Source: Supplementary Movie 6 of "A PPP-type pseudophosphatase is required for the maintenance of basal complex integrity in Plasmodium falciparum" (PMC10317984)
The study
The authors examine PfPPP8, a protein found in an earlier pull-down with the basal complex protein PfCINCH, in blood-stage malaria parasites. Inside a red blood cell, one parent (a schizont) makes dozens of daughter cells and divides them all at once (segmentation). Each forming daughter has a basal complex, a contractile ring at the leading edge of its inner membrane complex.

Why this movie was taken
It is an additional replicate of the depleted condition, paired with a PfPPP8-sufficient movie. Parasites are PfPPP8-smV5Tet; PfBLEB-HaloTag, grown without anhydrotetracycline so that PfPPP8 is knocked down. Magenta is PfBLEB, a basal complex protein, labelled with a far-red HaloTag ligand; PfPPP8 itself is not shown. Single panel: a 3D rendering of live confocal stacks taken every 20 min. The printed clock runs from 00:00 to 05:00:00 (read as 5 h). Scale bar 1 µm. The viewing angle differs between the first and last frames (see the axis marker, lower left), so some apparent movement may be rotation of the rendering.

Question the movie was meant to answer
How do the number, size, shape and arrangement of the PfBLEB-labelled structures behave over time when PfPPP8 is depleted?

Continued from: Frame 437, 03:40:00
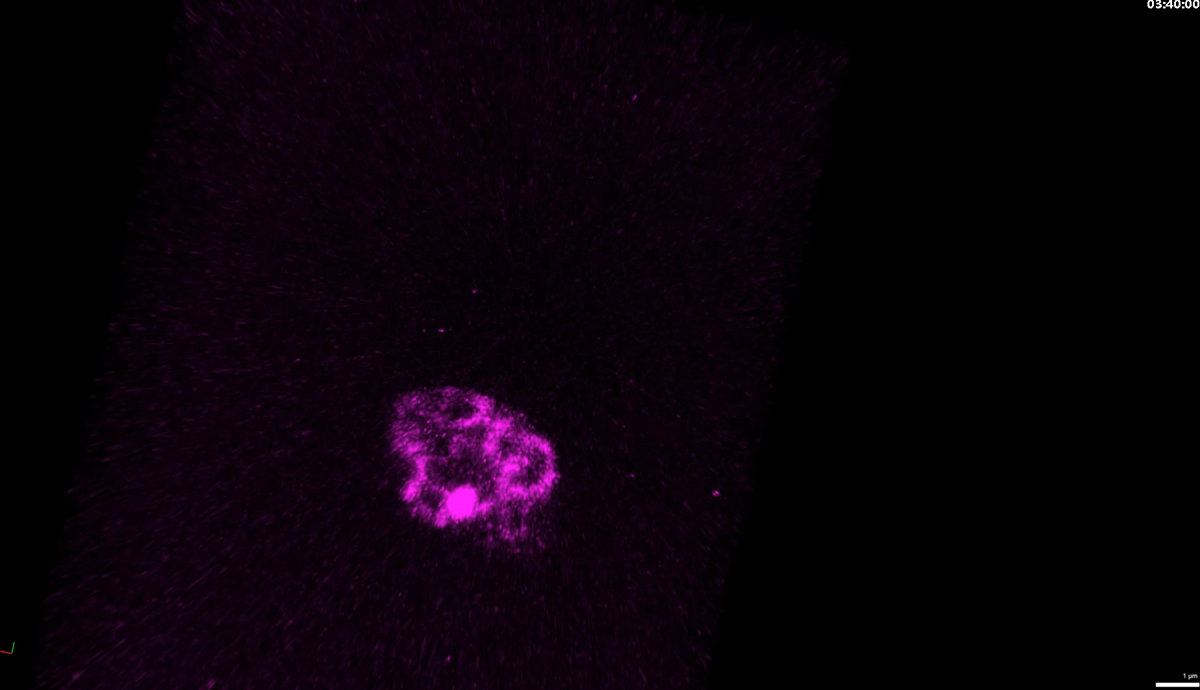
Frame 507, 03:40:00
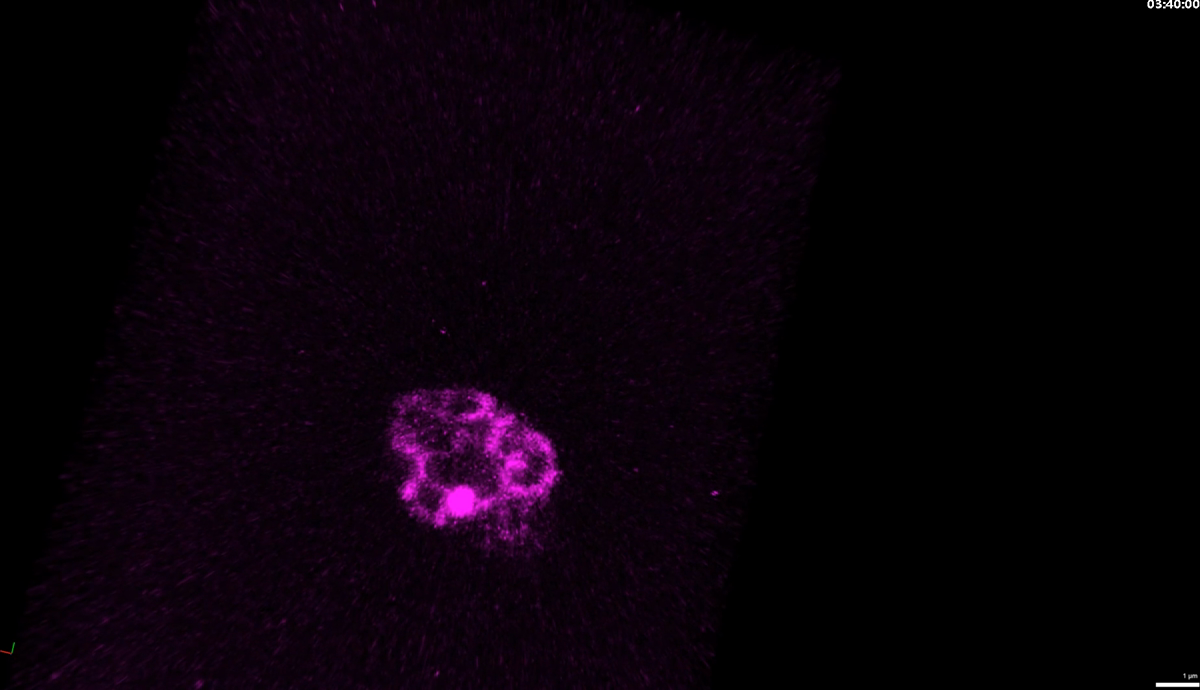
The schizont shows no new biology here, because the clock stays at 03:40 and only the view turns; the new angle does help sort real PfBLEB structures from overlap. The rounded edge outline, the partly outlined gap at the broad end and a gap of about 0.5 µm beside the bright focus all survive, so they are probably real PfBLEB-bordered compartments. The large central dim region becomes clearer and more continuously bordered as the view turns. The grainy PfBLEB I said was breaking it up therefore lay at least partly at another depth.

The dense patch now projects into the edge outline, so it may be a separate accumulation rather than a thickened border, which weakens the case for closure. A strand still links this outline to the focus, so I overstated the loss of their connection. Unequal, linked outlines still fit disorganised basal complexes without PfPPP8, but PfBLEB surrounding nuclei remains possible.

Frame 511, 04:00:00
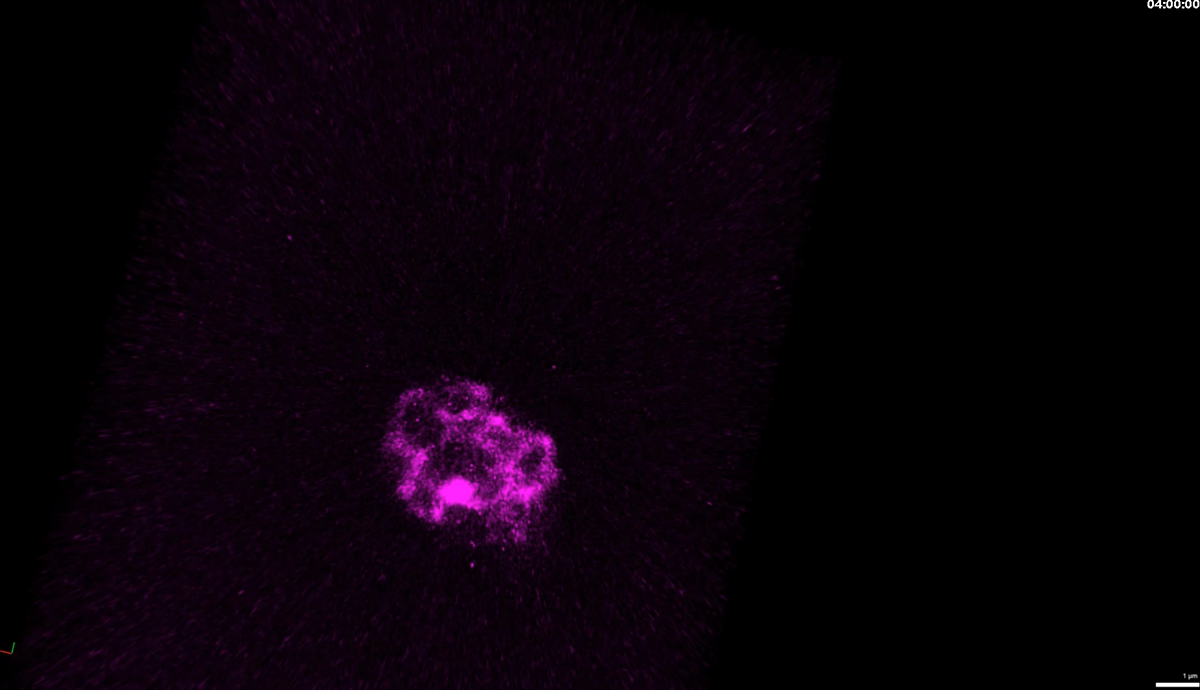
The schizont has loosened its PfBLEB outlines again rather than tightening them into basal rings. With almost no turn of the view, the crisp borders seen at 03:40 become broader and grainier at 04:00. The rounded edge compartment stays about 1.2 µm long between its walls while its short axis goes from roughly 1.0 to 0.85 µm, and it loses its internal patch. Grainy PfBLEB fills in between it and the smaller, less sharply bordered central dim region. A contracting basal complex should also narrow, but its PfBLEB would be expected to become more concentrated, and this border is slightly weaker. Tilting or distortion is therefore at least as likely, and slight parasite movement or weaker signal could also blur several borders together.

The gap beside the focus is fainter but still there at about 0.5 µm, close to its size at 02:20, so it behaves like a lasting ring or compartment that does not contract. At the broad end, two unequal gaps are now partly outlined. This repeated reshaping without uniform closure fits disorganised basal complexes after PfPPP8 depletion. The focus is wider and flatter but still intense, so PfBLEB has not visibly dispersed from it.

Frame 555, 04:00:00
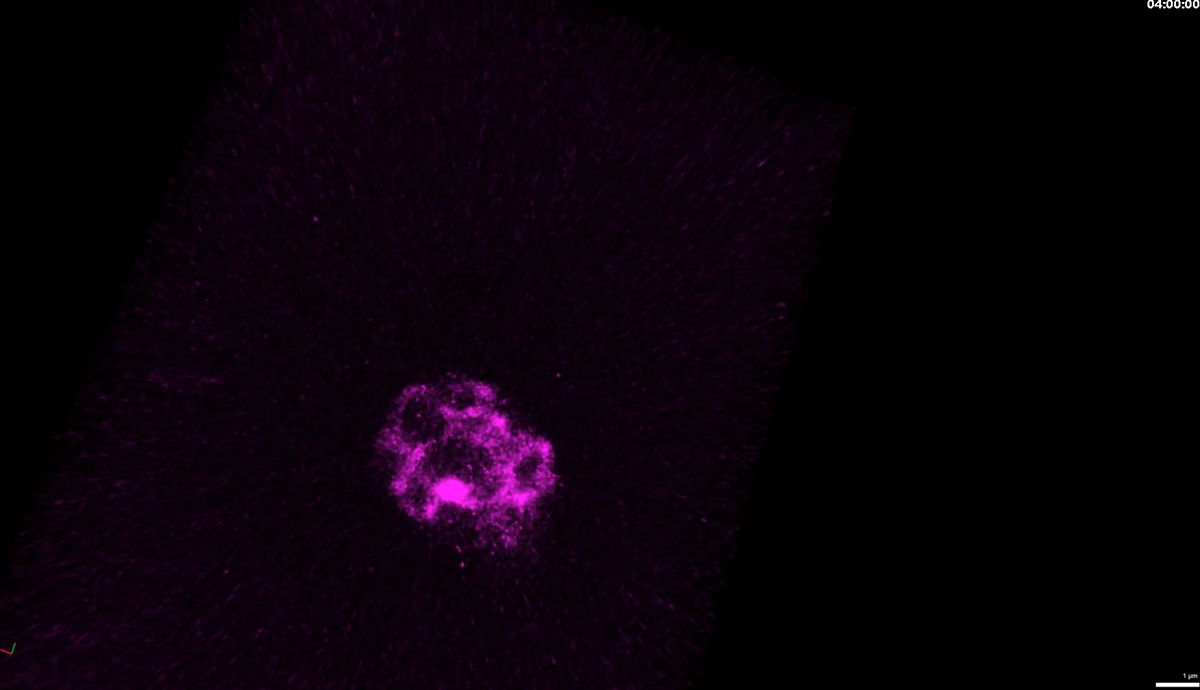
The schizont shows no new biology here: the clock stays at 04:00 and only the view turns, so this is another test of which PfBLEB outlines are real. The narrowed edge compartment, the central dim region of roughly 1 µm and the two unequal gaps at the broad end all survive. They are therefore probably PfBLEB-bordered spaces rather than chance crossings of strands.

The border of the edge compartment looks somewhat cleaner and more continuous from this angle. Some of the graininess I read as loosening at 04:00 was therefore probably overlap, and a narrowing ring is a little more plausible, though tilt still cannot be excluded. The other outlines remain larger or open, so nothing here amounts to coordinated contraction.

Their borders still run into one another, which fits basal complexes that are joined or poorly separated without PfPPP8, but PfBLEB around nuclei could look the same. The focus stays broad and intense, as expected of a solid accumulation rather than a ring seen edge-on, although the turn is small.

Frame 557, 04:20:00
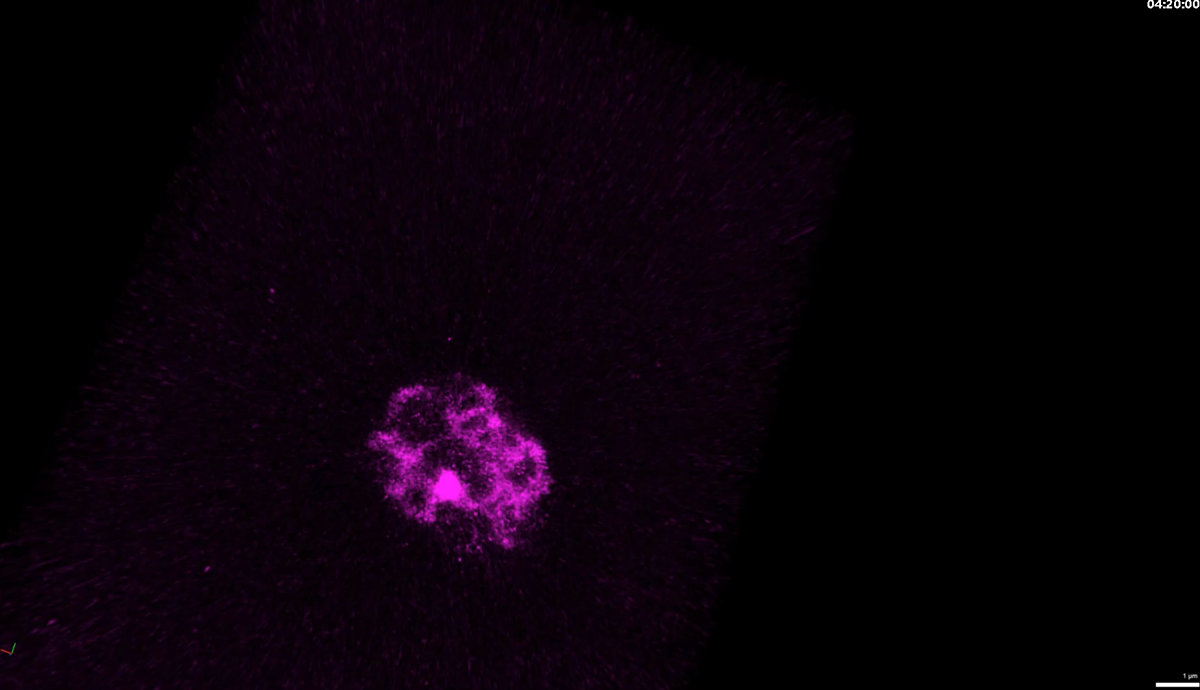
The schizont is still reshaping its PfBLEB structures without closing them together. Between 04:00 and 04:20 the edge compartment's border grows grainier and its dim interior looks smaller, but from wall to wall it stays about 1 µm across, and its interior stays about 0.4 as bright as its wall. A closing ring should shrink and concentrate PfBLEB into a tighter outline, and this step, seen from this angle, shows neither clearly.

At the broad end, one gap stays open at about 1.2 µm, while beside it PfBLEB now outlines a gap of roughly 0.5 µm where there had been a dense band. The view barely turns, so this is probably rearrangement. Such unequal neighbours with shared borders fit basal complexes that are poorly matched or separated without PfPPP8, though nuclei or stacked rings could mimic them. The gap of about 0.5 µm on the outer side of the focus is also still present.

The focus changes from broad and flat to compact and wedge-shaped but stays intense, so the accumulation can deform or shift without visibly releasing its PfBLEB.

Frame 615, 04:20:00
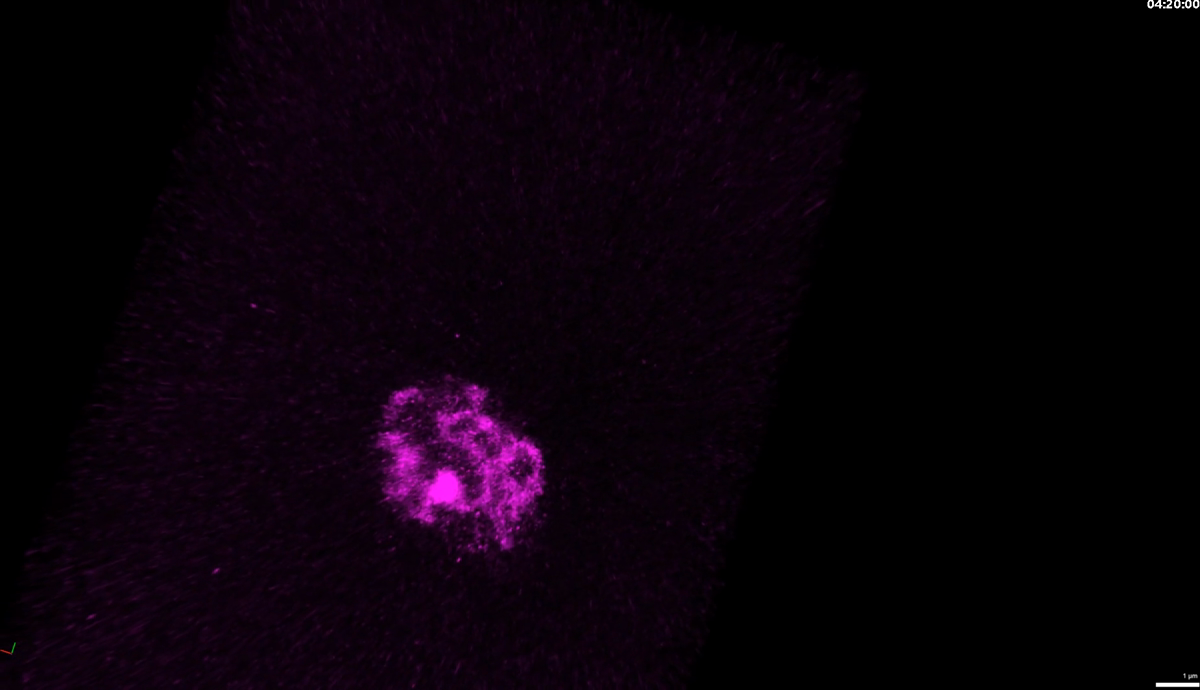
The schizont shows no new biology here: the clock stays at 04:20 and only the view turns, so this tests which PfBLEB outlines are real. The edge compartment has a cleaner, nearly closed PfBLEB border around a dim interior of roughly 0.5 µm, and still measures about 0.95 µm from wall to wall. Its grainy border was therefore partly overlap. It remains the best candidate for a single basal complex, although a tilted ring or PfBLEB around a nucleus would look alike.

The small outline at the broad end also survives, and a second small gap can be glimpsed next to it. The neighbouring gap of about 1.2 µm stays open, so PfBLEB compartments of very different size still lie side by side with borders that run together. That fits uneven, poorly separated basal complexes without PfPPP8. The small gap on the outer side of the focus blurs as the view turns, so from here it is a weaker ring candidate.

The focus looks rounder, so its wedge shape was partly a matter of angle, which weakens my claim that it deformed.

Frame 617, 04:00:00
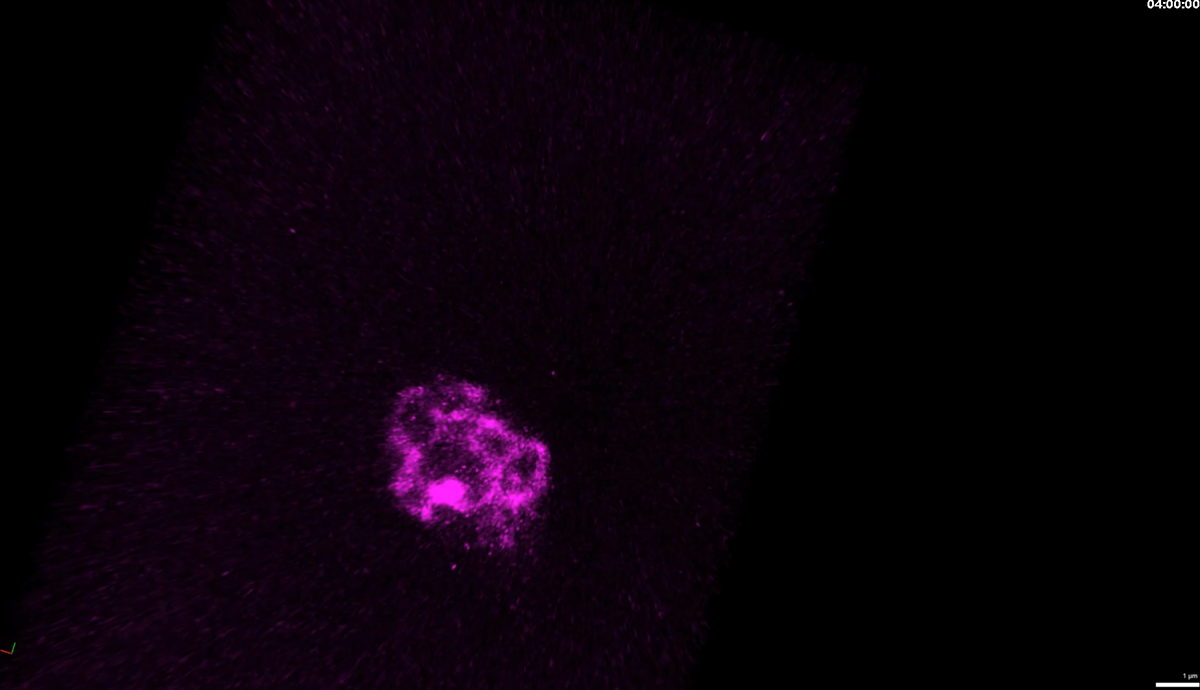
The schizont has not moved on here: the clock steps back from 04:20 to 04:00, so the rendering is replaying an earlier state, and any real change ran the other way. Because the view is nearly matched, the replay allows a fairer comparison of those two times.

Read forward, the edge compartment's dim interior shortens from roughly 0.9 to 0.5 µm while keeping a PfBLEB border. That supports a narrowing basal complex better than angle alone did, though tilt of the parasite remains possible. Toward the broad end, the small outline present at 04:20 is a dense band at 04:00, so PfBLEB probably did rearrange there. The second small gap is already faintly visible at 04:00, so it may not be new.

One compartment narrows while others stay open, which still fits uncoordinated basal complexes without PfPPP8. The focus is flatter at 04:00 than at 04:20 even from this similar angle, so I was too quick to put its change of shape down to viewpoint.

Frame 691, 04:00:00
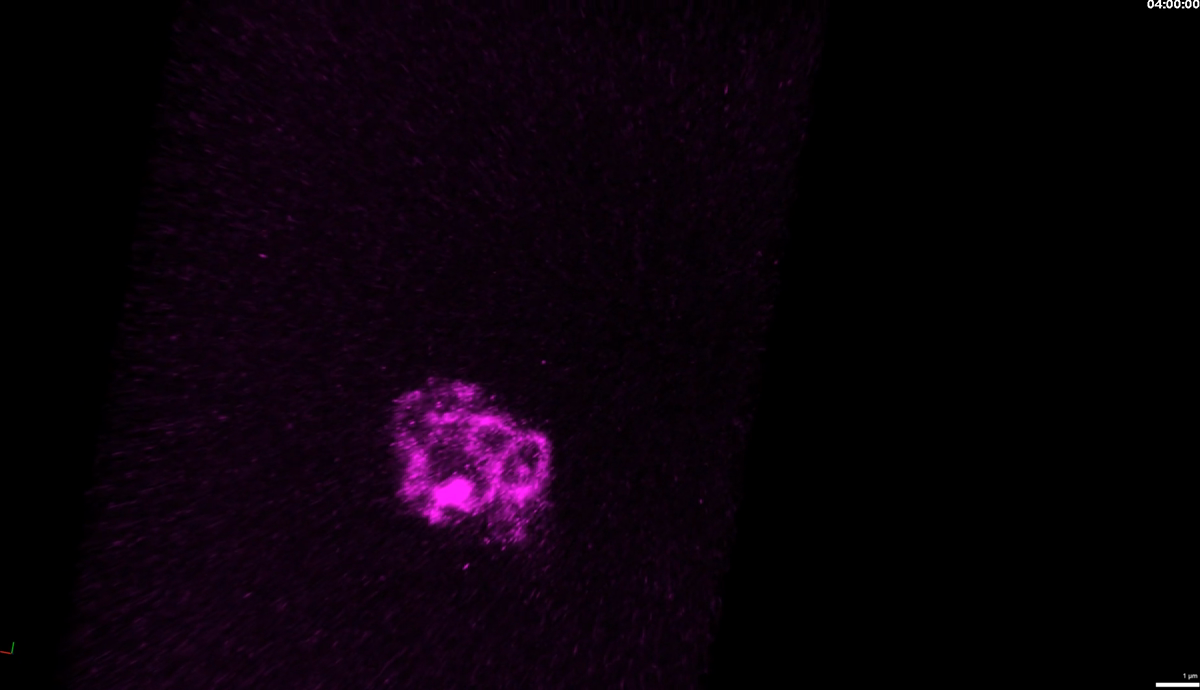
The schizont shows no new biology here, because the clock stays at 04:00 and only the view turns, but the new angle gives the clearest ring candidate so far. The edge compartment now has a nearly continuous PfBLEB border around an interior of roughly 0.7 by 0.9 µm. Beside it, a gap of about 0.5 µm becomes rounder and better enclosed. The two still appear to share a wall, and the larger central dim region stays open. Basal complexes that are unequal and poorly separated without PfPPP8 would look like this, although PfBLEB around nuclei would too.

A small PfBLEB spot appears inside the edge compartment as the view turns. It may lie above or below the ring, and it means the internal patch I thought was lost by 04:00 may only have been hidden. The focus goes from flattened to more oblique and lobed by rotation alone, so its outline at one angle is poor evidence that it deforms.

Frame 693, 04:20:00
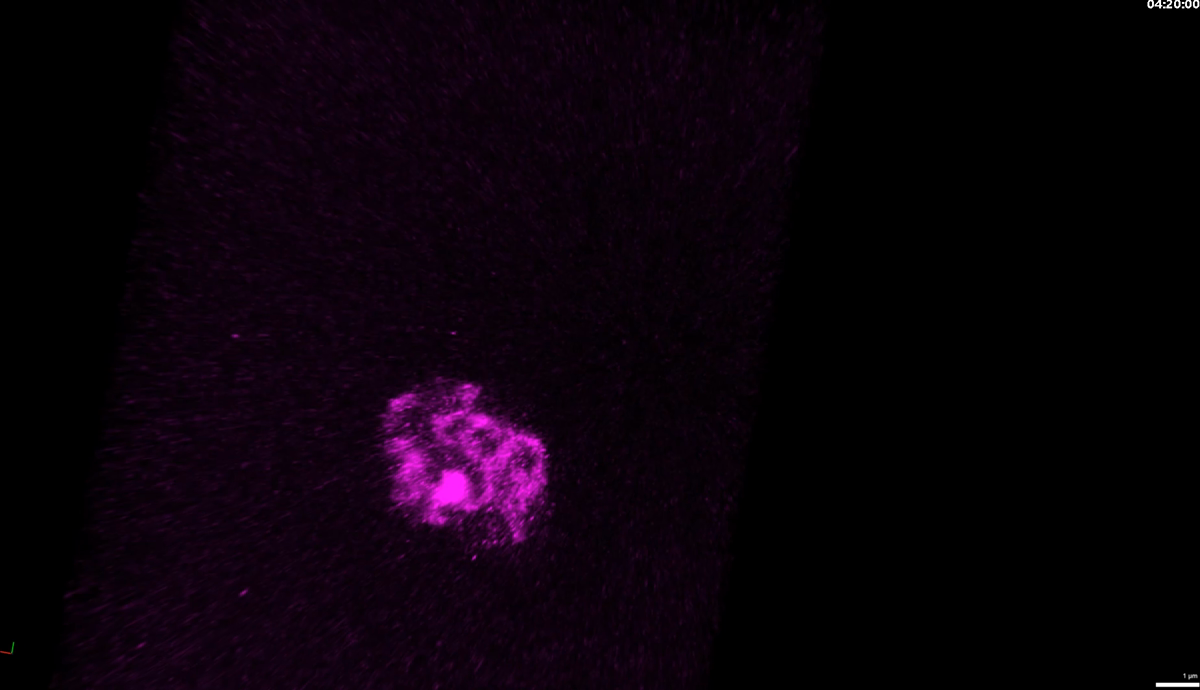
The schizont again goes from 04:00 to 04:20, so this is the same 20 min replayed from another angle rather than new progress, and the view hardly turns. The edge compartment, the best ring candidate at 04:00, does not tighten cleanly. Its dim interior shrinks to roughly 0.6 µm, but the PfBLEB border thickens and turns grainy, and PfBLEB fills its inner half. A contracting basal complex should keep a compact, concentrated ring, so tilt or distortion explains this at least as well, and my support for narrowing should be more cautious.

Nearby, the gap of about 0.5 µm persists, and a second small one becomes outlined next to it, while a wider gap opens at the broad end. Neighbours thus differ in size and still share borders, as expected if basal complexes are poorly coordinated without PfPPP8, though nuclei could mimic them.

The focus becomes more compact at a matched angle, so it probably moved or reshaped slightly, without visibly dispersing. The whole outline also shifts a little, so parasite movement contributes.

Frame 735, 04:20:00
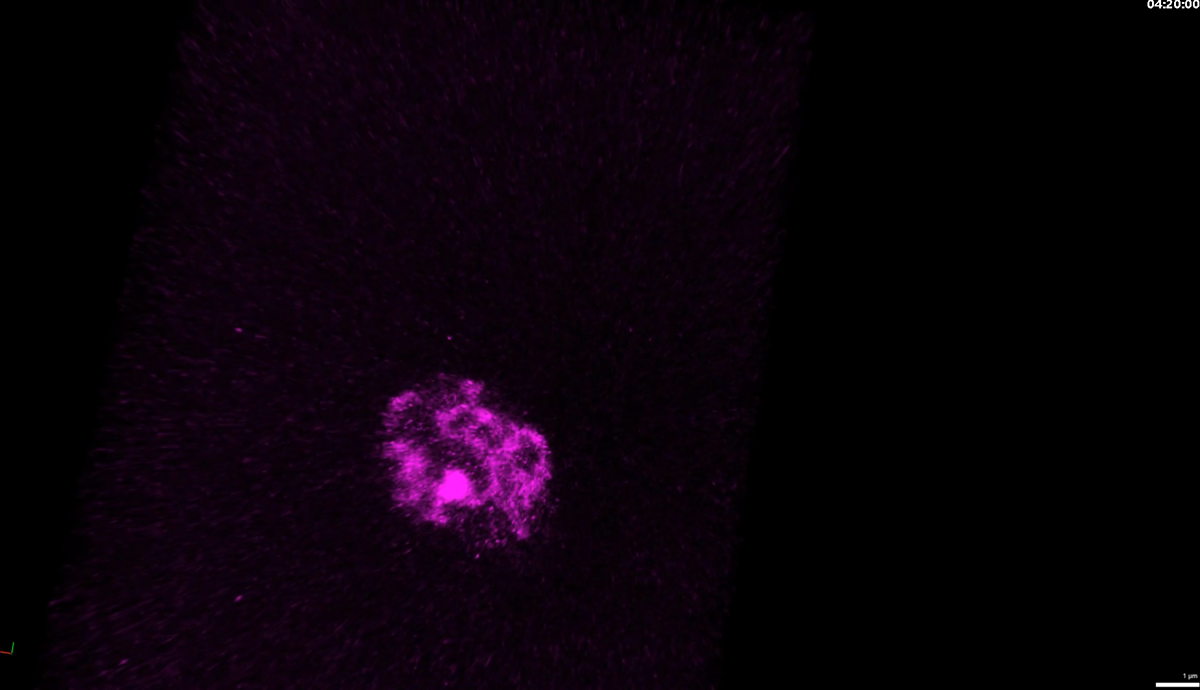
The schizont shows no new biology here: the clock stays at 04:20 and only the view turns, so this again tests which PfBLEB outlines are real. The edge compartment keeps a nearly closed border, and its interior, still about 0.6 µm across, looks somewhat clearer. Some of the PfBLEB I described as filling its inner half therefore probably lay at another depth, so the replay argues less strongly against a narrowed basal complex than I suggested.

Of the two small neighbouring outlines, one stays distinct while the second becomes grainier and harder to separate, making it the weaker ring candidate. The wide gap toward the broad end remains open. PfBLEB compartments thus stay unequal, with borders that run together, consistent with poorly coordinated basal complexes without PfPPP8, though PfBLEB around nuclei could still look like this. The focus stays compact and intense through the turn, as expected of a solid accumulation.

